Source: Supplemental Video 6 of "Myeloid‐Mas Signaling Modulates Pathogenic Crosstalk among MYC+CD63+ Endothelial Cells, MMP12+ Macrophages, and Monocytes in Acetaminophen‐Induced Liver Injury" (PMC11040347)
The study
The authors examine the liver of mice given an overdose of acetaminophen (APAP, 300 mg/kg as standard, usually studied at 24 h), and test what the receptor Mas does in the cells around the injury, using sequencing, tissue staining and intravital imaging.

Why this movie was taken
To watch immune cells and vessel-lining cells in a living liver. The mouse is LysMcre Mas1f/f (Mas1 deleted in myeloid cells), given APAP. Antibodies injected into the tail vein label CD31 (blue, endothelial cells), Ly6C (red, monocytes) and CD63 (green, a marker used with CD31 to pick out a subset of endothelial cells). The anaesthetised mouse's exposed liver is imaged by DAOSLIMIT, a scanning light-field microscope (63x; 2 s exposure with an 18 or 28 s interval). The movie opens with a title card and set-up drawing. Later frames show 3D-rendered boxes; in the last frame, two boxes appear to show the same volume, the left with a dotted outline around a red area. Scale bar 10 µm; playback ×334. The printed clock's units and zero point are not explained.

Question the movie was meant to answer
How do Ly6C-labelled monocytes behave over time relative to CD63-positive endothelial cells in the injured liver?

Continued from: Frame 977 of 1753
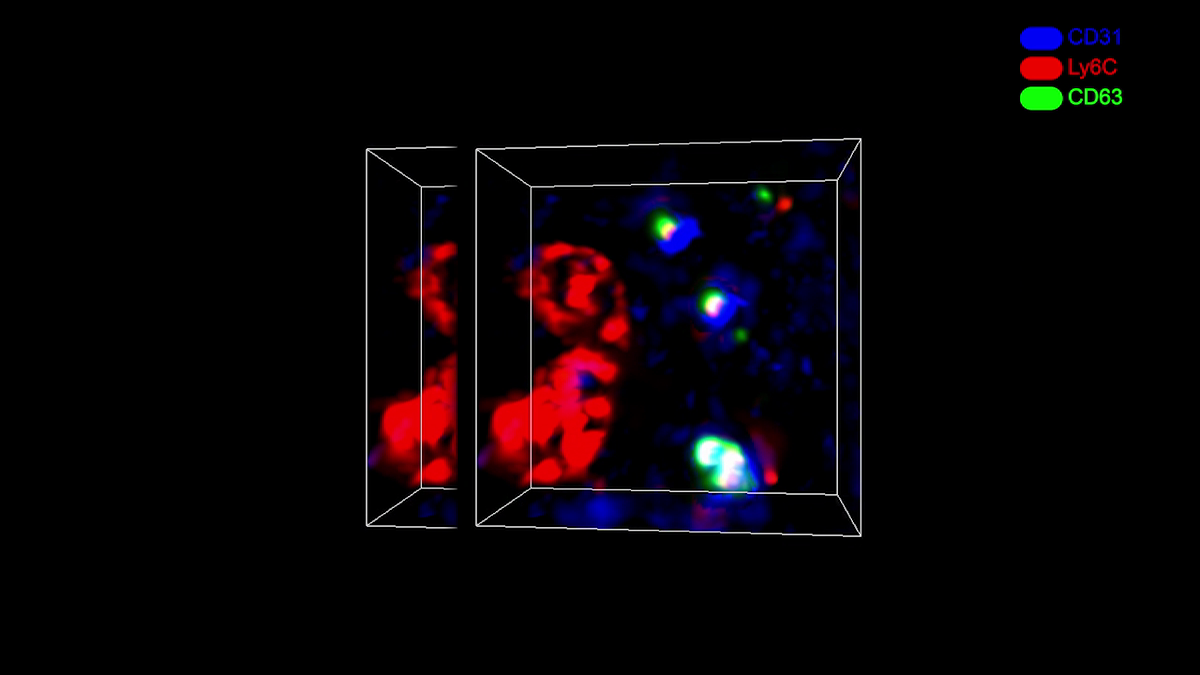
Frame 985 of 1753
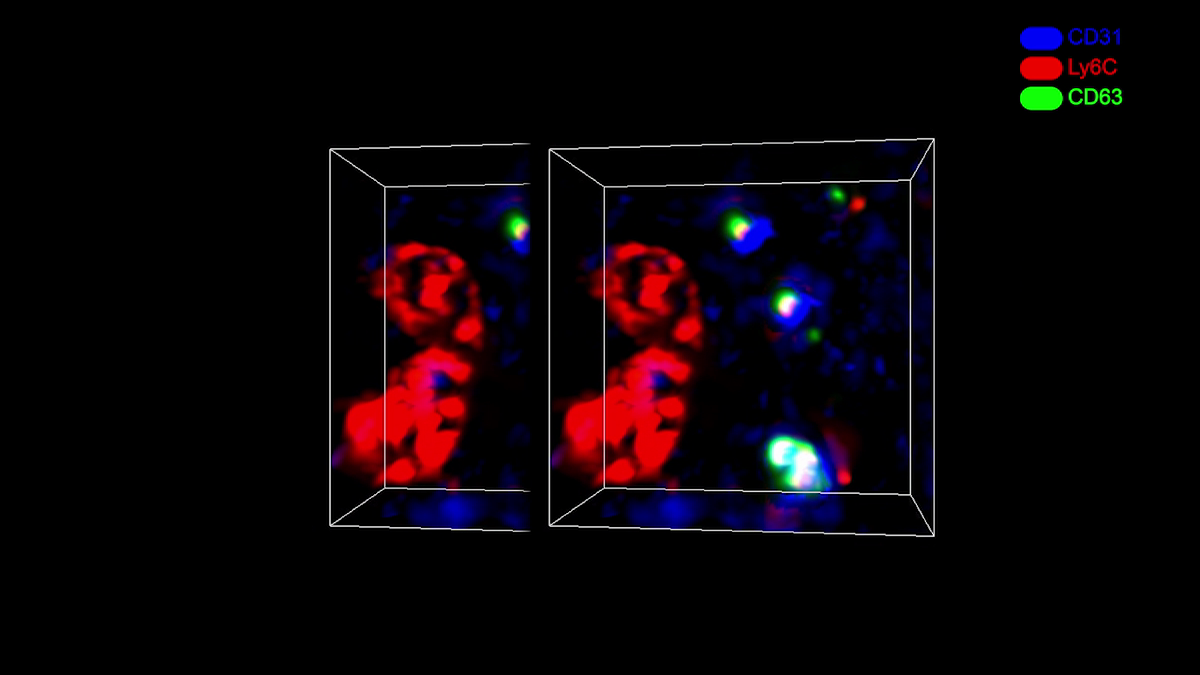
The cells and CD63 sites do not visibly change: this is still one moment, with the second copy of the volume opening further. The probable monocytes still stand clear of the larger CD63 sites, so there is no new contact or movement to explain.

One correction: all three larger sites, not only the largest, carry some Ly6C, since the two smaller ones also show it where CD63 meets the CD31 patch. Ly6C on some endothelium, membrane left by an earlier leukocyte, or autofluorescence could each explain this. Near the far edge, a tiny CD63 spot and a tiny Ly6C spot lie side by side without merging, so the labels can separate, although bleed-through at the brightest sites remains possible.

A Ly6C-bearing bead at the upper cell's lower edge narrows the gap to the lower cell. It could be a small protrusion holding the pair together, but only later movement can show whether they are attached.

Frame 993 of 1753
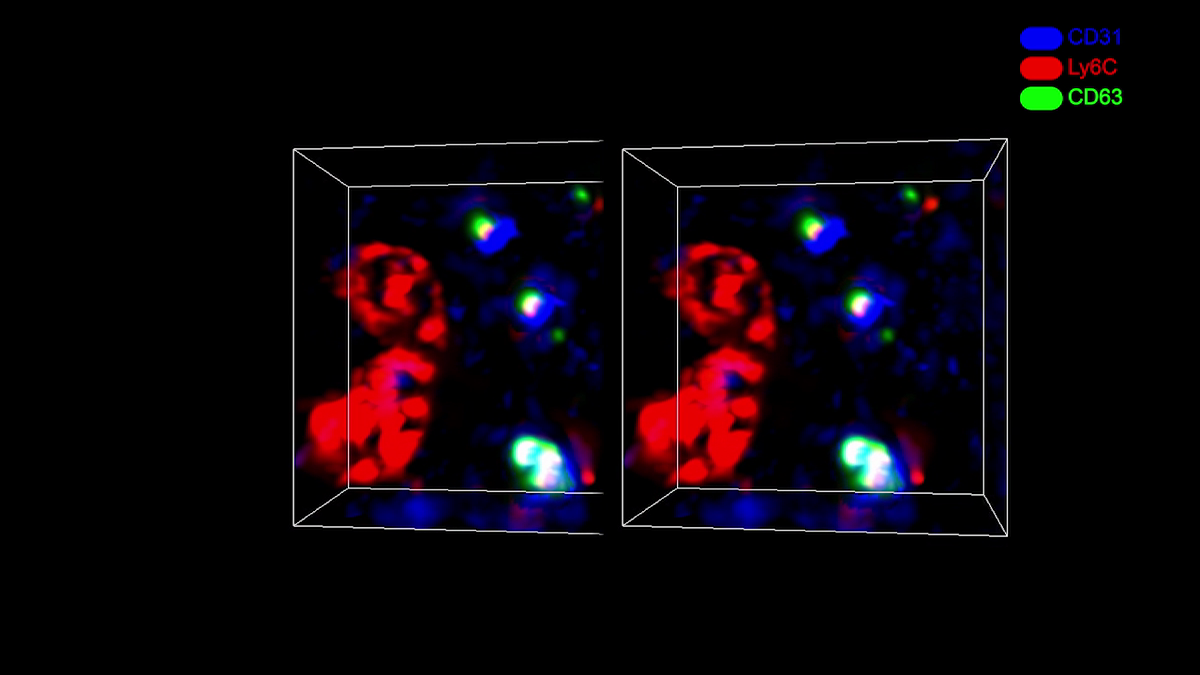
The cells do not visibly change: both probable monocytes and every CD63 site keep the same shape and spacing as the second copy opens further, so this is still one moment and says nothing yet about adhesion or crawling.

The still view does qualify the baseline. The largest CD63 site is not free of leukocyte-like material: on its side away from the monocytes, a faint Ly6C streak runs along it and ends in a small bright bead. It could be a membrane strand shed by a leukocyte that had been attached there, a thin process of a cell mostly outside the volume, or Ly6C on the vessel lining itself. Beside the middle site lies a small CD63 spot with little CD31 or Ly6C, which fits a vesicle or cell fragment better than the CD31-bearing endothelial subset. If the monocytes later move toward these sites, Ly6C already present there should not be counted as new contact.

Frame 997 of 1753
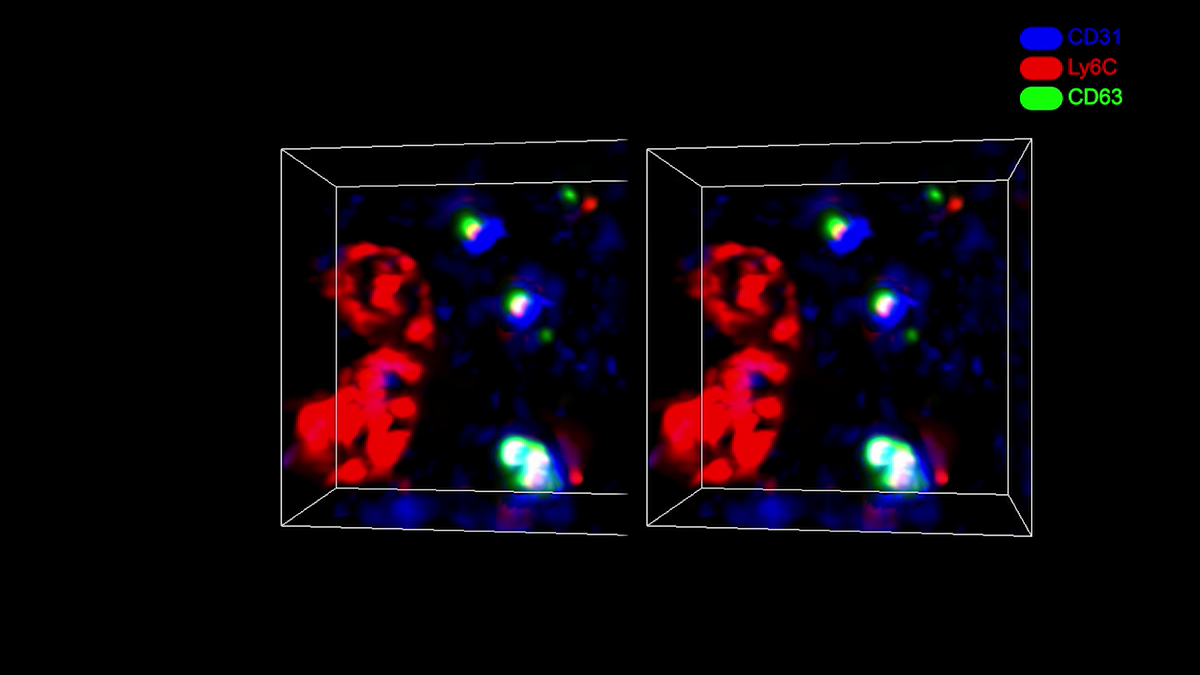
The cells do not visibly change. The two probable monocytes, the bead between them and all the CD63 sites keep their shapes and spacing while the two copies of the volume separate further. This is still the same moment, so the gap between the monocytes and the larger CD63 sites is the starting arrangement, not evidence of avoidance or failed adhesion.

The still view does leave the identity of the lower cell open. Its Ly6C is strong and broken into blocks by dark clefts, unlike the single rim of the upper cell. That could be one monocyte with a heavily folded surface, or several leukocytes packed together. Neutrophils are also possible, since they carry some Ly6C and gather in APAP-injured liver in other work. If parts of this mass later move independently, that would favour a cluster.

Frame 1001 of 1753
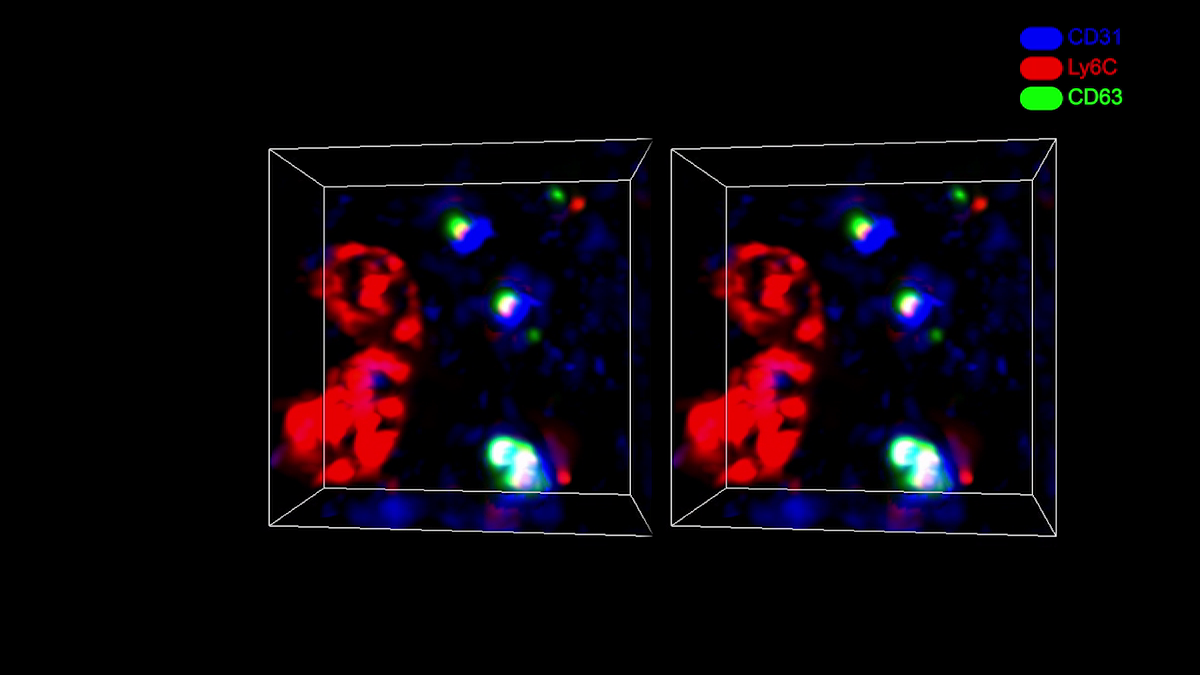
The cells do not visibly change. Both copies of the volume are now fully open and match, with the two probable monocytes and all the CD63 sites in the same arrangement, so this is still the starting moment and gives no information about crawling or retention.

The still view leaves open whether the monocytes and the larger CD63 sites share a blood channel. CD31 between them is only faint and scattered, with no continuous wall to trace. The gap is less than a leukocyte's width, too narrow for a whole hepatocyte, which is usually 20 to 30 µm across. It could be open sinusoid lumen, which the monocytes could cross by crawling along the wall, or the edge of a hepatocyte separating two channels. If it is tissue, staying apart would reflect anatomy rather than weak attraction to CD63-positive endothelium.

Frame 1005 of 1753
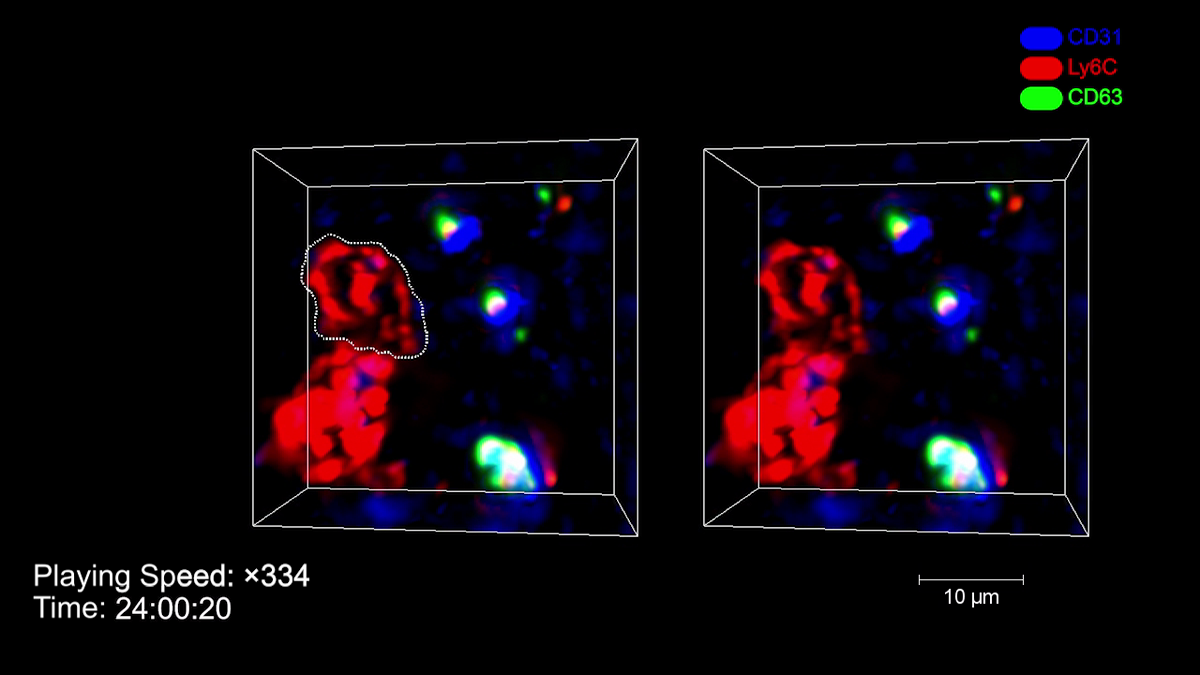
The upper Ly6C-positive cell is already reshaping its surface, as a live, adherent leukocyte would. The bead at its lower edge has given way to a string of finer Ly6C spots about 1 µm further out, and the opposite flank has drawn in by a similar amount. Actin-driven ruffling and redistribution of surface Ly6C could do this. It is too small a step to call directed crawling, and the cell remains about 5 µm from the nearest larger CD63 site and about 7 µm from the middle one.

The clock now reads 24:00:20, which matches a 2 s exposure plus an 18 s interval and supports reading it in seconds. If the still view was 24:00:00, these changes took about 20 s.

The lower Ly6C-positive mass keeps its overall extent, but its clefts rearrange and a faint Ly6C patch appears beside its base, perhaps a protrusion or another cell entering the volume. The CD63 sites stay in place, so tissue drift is unlikely to explain the changes. The outline takes in only the upper cell, so the authors treat the touching pair as separate.

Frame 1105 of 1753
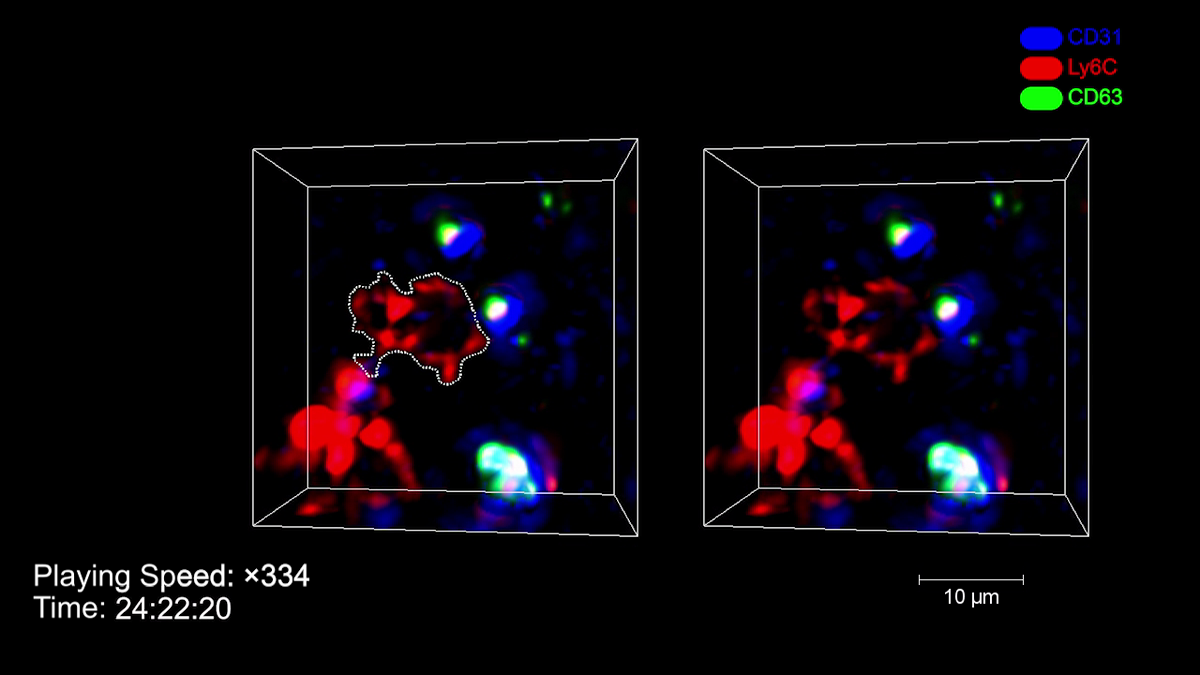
The upper monocyte detaches from the Ly6C-positive mass below and crawls toward the middle CD63 site, the first candidate for new contact in this region. For about 18 minutes it mainly remodels in place, but it is already probing: at about 24:02 to 24:03 it sends short points to within about 3 µm of that site, and withdraws them by 24:04. Between 24:18 and 24:22 its body shifts about 4 µm and stretches across the gap, reaching the site's margin from about 24:21. This probably reflects actin-driven extension in front and contraction behind. Contact is uncertain in depth, and CD63 need not be the attractant.

Its separation by 24:15 exposes a CD31 patch with a faint CD63 spot between the two bodies. That patch stays nearly in place while the cells move, so it is probably vessel wall or an adherent platelet, not the leukocyte's own CD31 as I had allowed. It may have been an anchor for both cells; strong Ly6C overlies it again at 24:22.

The lower mass breaks into lobes with thin arms, fitting a cluster or one highly ruffled cell. Around 24:16 it almost vanishes for a single sample and returns at once, too abrupt for cells leaving, so later disappearances here need caution.

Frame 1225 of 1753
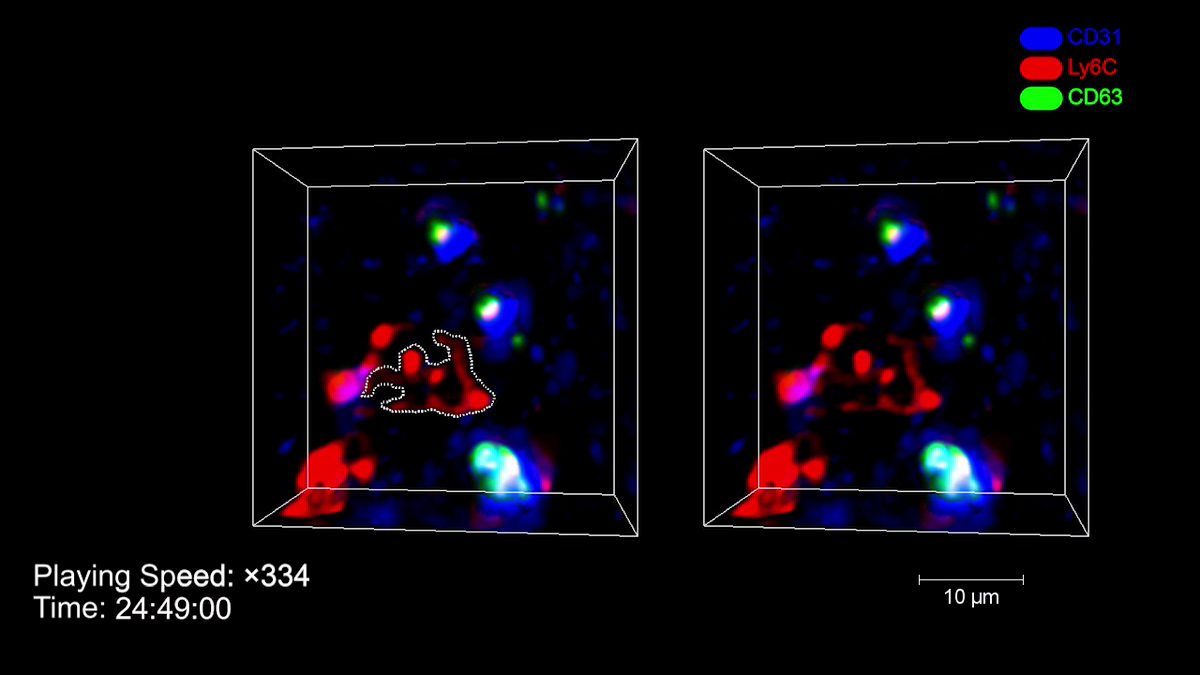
The upper monocyte gives up its reach toward the middle CD63 site and turns to a closer foothold. Its edge is last near that site at about 24:25, and by 24:27 it has pulled back into a rounded cell with a gap of about 4 µm, so that possible contact lasted about five minutes, unlike the 90-minute hold in the other region. By 24:31 it has moved down beside the small fixed CD31 patch, now showing a clear CD63 spot, and it mostly stays beside it to 24:44. Probably the patch serves as an adhesion point around which the cell pivots.

From there the cell probes toward the largest CD63 site: at about 24:32 a thin arm reaches that site's margin for one sample, and by 24:35 the cell has stretched to about 17 µm. Around 24:39 to 24:42 the Ly6C signal is in pieces and the outline follows only some of them. The cell then rounds up and spreads again, ending roughly 3 µm short of the site. Strong Ly6C now overlies the patch and joins a bead outside the outline, perhaps a retraction strand or another cell.

The lower mass repeatedly breaks up and compacts, favouring a shifting cluster, though changes in depth could contribute.

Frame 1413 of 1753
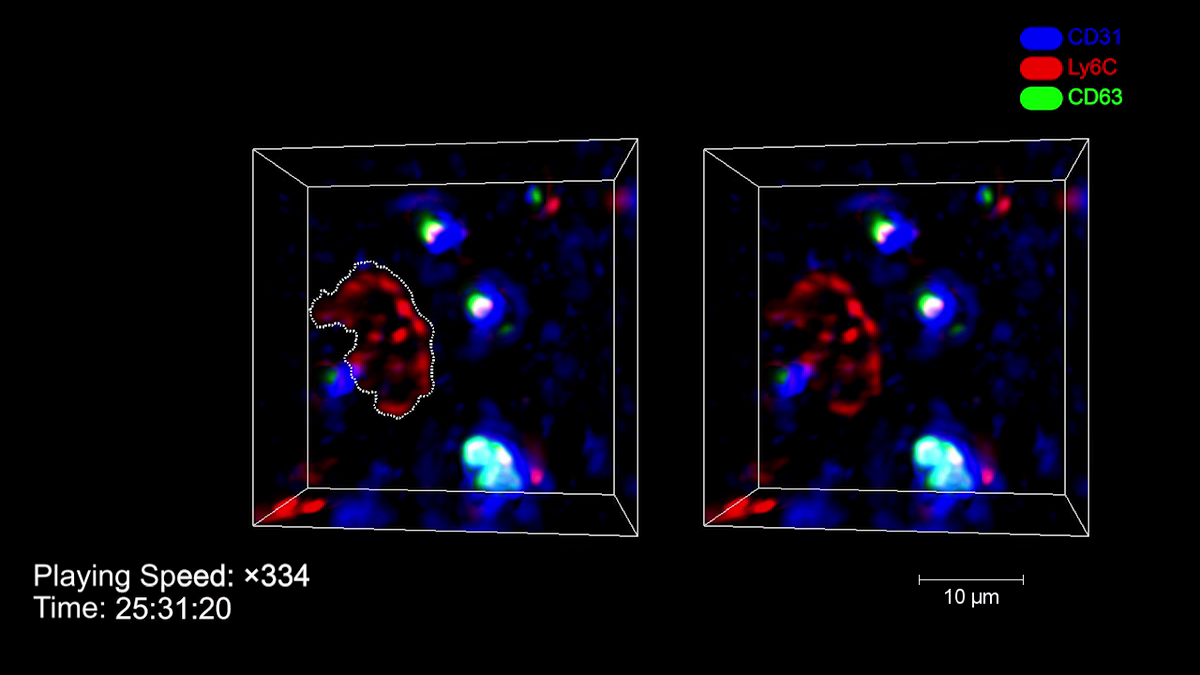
The monocyte patrols a small neighbourhood, visiting CD63-positive sites for minutes without settling. From about 25:04 to 25:06 it holds a pointed extension against the margin of the middle site. By 25:09 it has swung down, stretched to about 16 µm, and until about 25:12 its lower end reaches within about 1 µm of the largest site, its best approach there so far apart from the brief arm at 24:32. It is back at the middle site's margin from 25:17 to 25:25, first with a thin arm and then with a broader flank. By 25:31 it has withdrawn about 3 µm and curves around the small fixed CD31 patch.

It touches or lies near that patch for much of this time, which fits the pivot idea. Probably a persistent foothold lets actin-driven protrusions probe in turn, while contacts with the larger sites fail to mature into firm adhesion.

Strong Ly6C comes and goes on the patch, even when the cell is mostly clear of it, as at 25:24. It switches at nearly the same clock times as an edge spot in the first region, tens of micrometres away. A shared change in depth or imaging is therefore likelier than a retraction strand or another cell's process. The lower mass dwindles to slivers, reappears at about 25:28 and shrinks again, so cells may be leaving the volume or it may be shifting in depth.

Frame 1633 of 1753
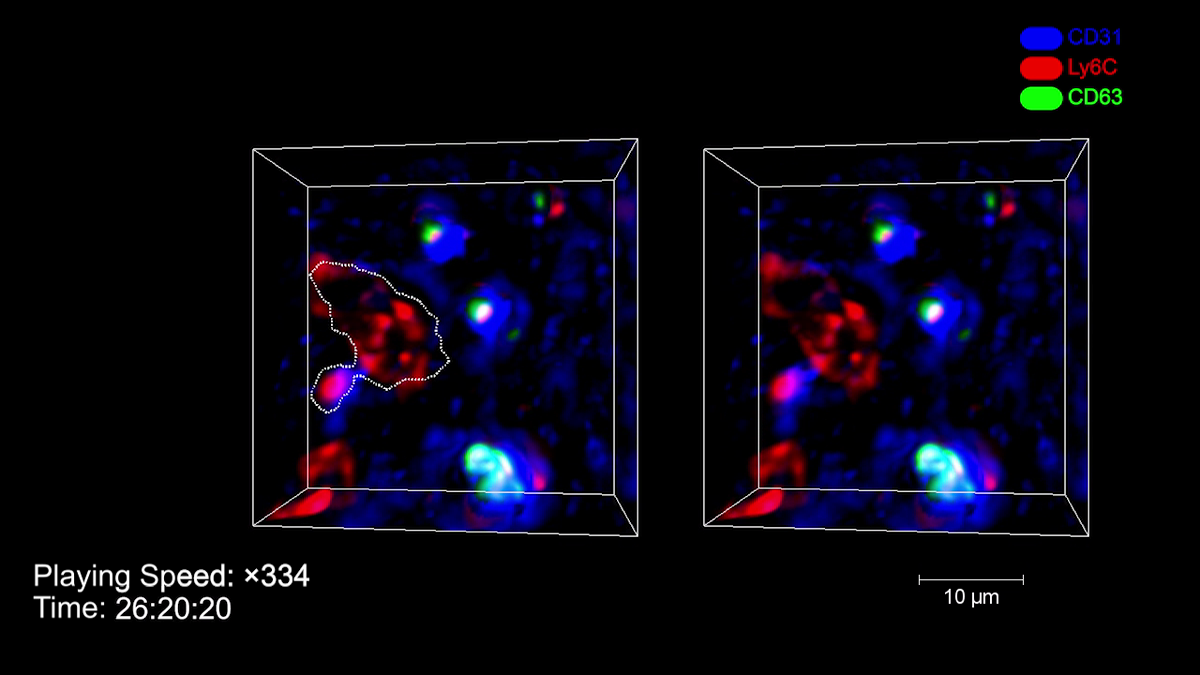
The monocyte keeps patrolling and twice more reaches the middle CD63-positive site, but does not stay. From about 25:34 to 25:36 its flank and a thin lower arm reach the site's margin. After moving down over the small CD31 patch by 25:47, it climbs back and from 26:03 to 26:06 curves around that margin, as a cell spreading on an adhesive surface would. By 26:07 it has let go, and by 26:12 it lies about 8 µm lower, with branching arms among the lower Ly6C-positive mass and its flank about 3 µm from the largest site. By 26:17 to 26:20 it is back almost where it began, a neck joining it to the patch. Identity at 26:12 is uncertain because the two cells merge.

The swings suggest rapid actin-driven protrusion on short-lived adhesions. At 26:04 the body clears the patch by 1 to 2 µm, so that foothold is not continuous.

The patch alternates between Ly6C and CD63. Its Ly6C tends to be present when Ly6C at the far edge is weak, and it still switches with the edge spot of the first region. That pattern fits a shift in depth or imaging shared across the field, not the comings and goings of this cell.

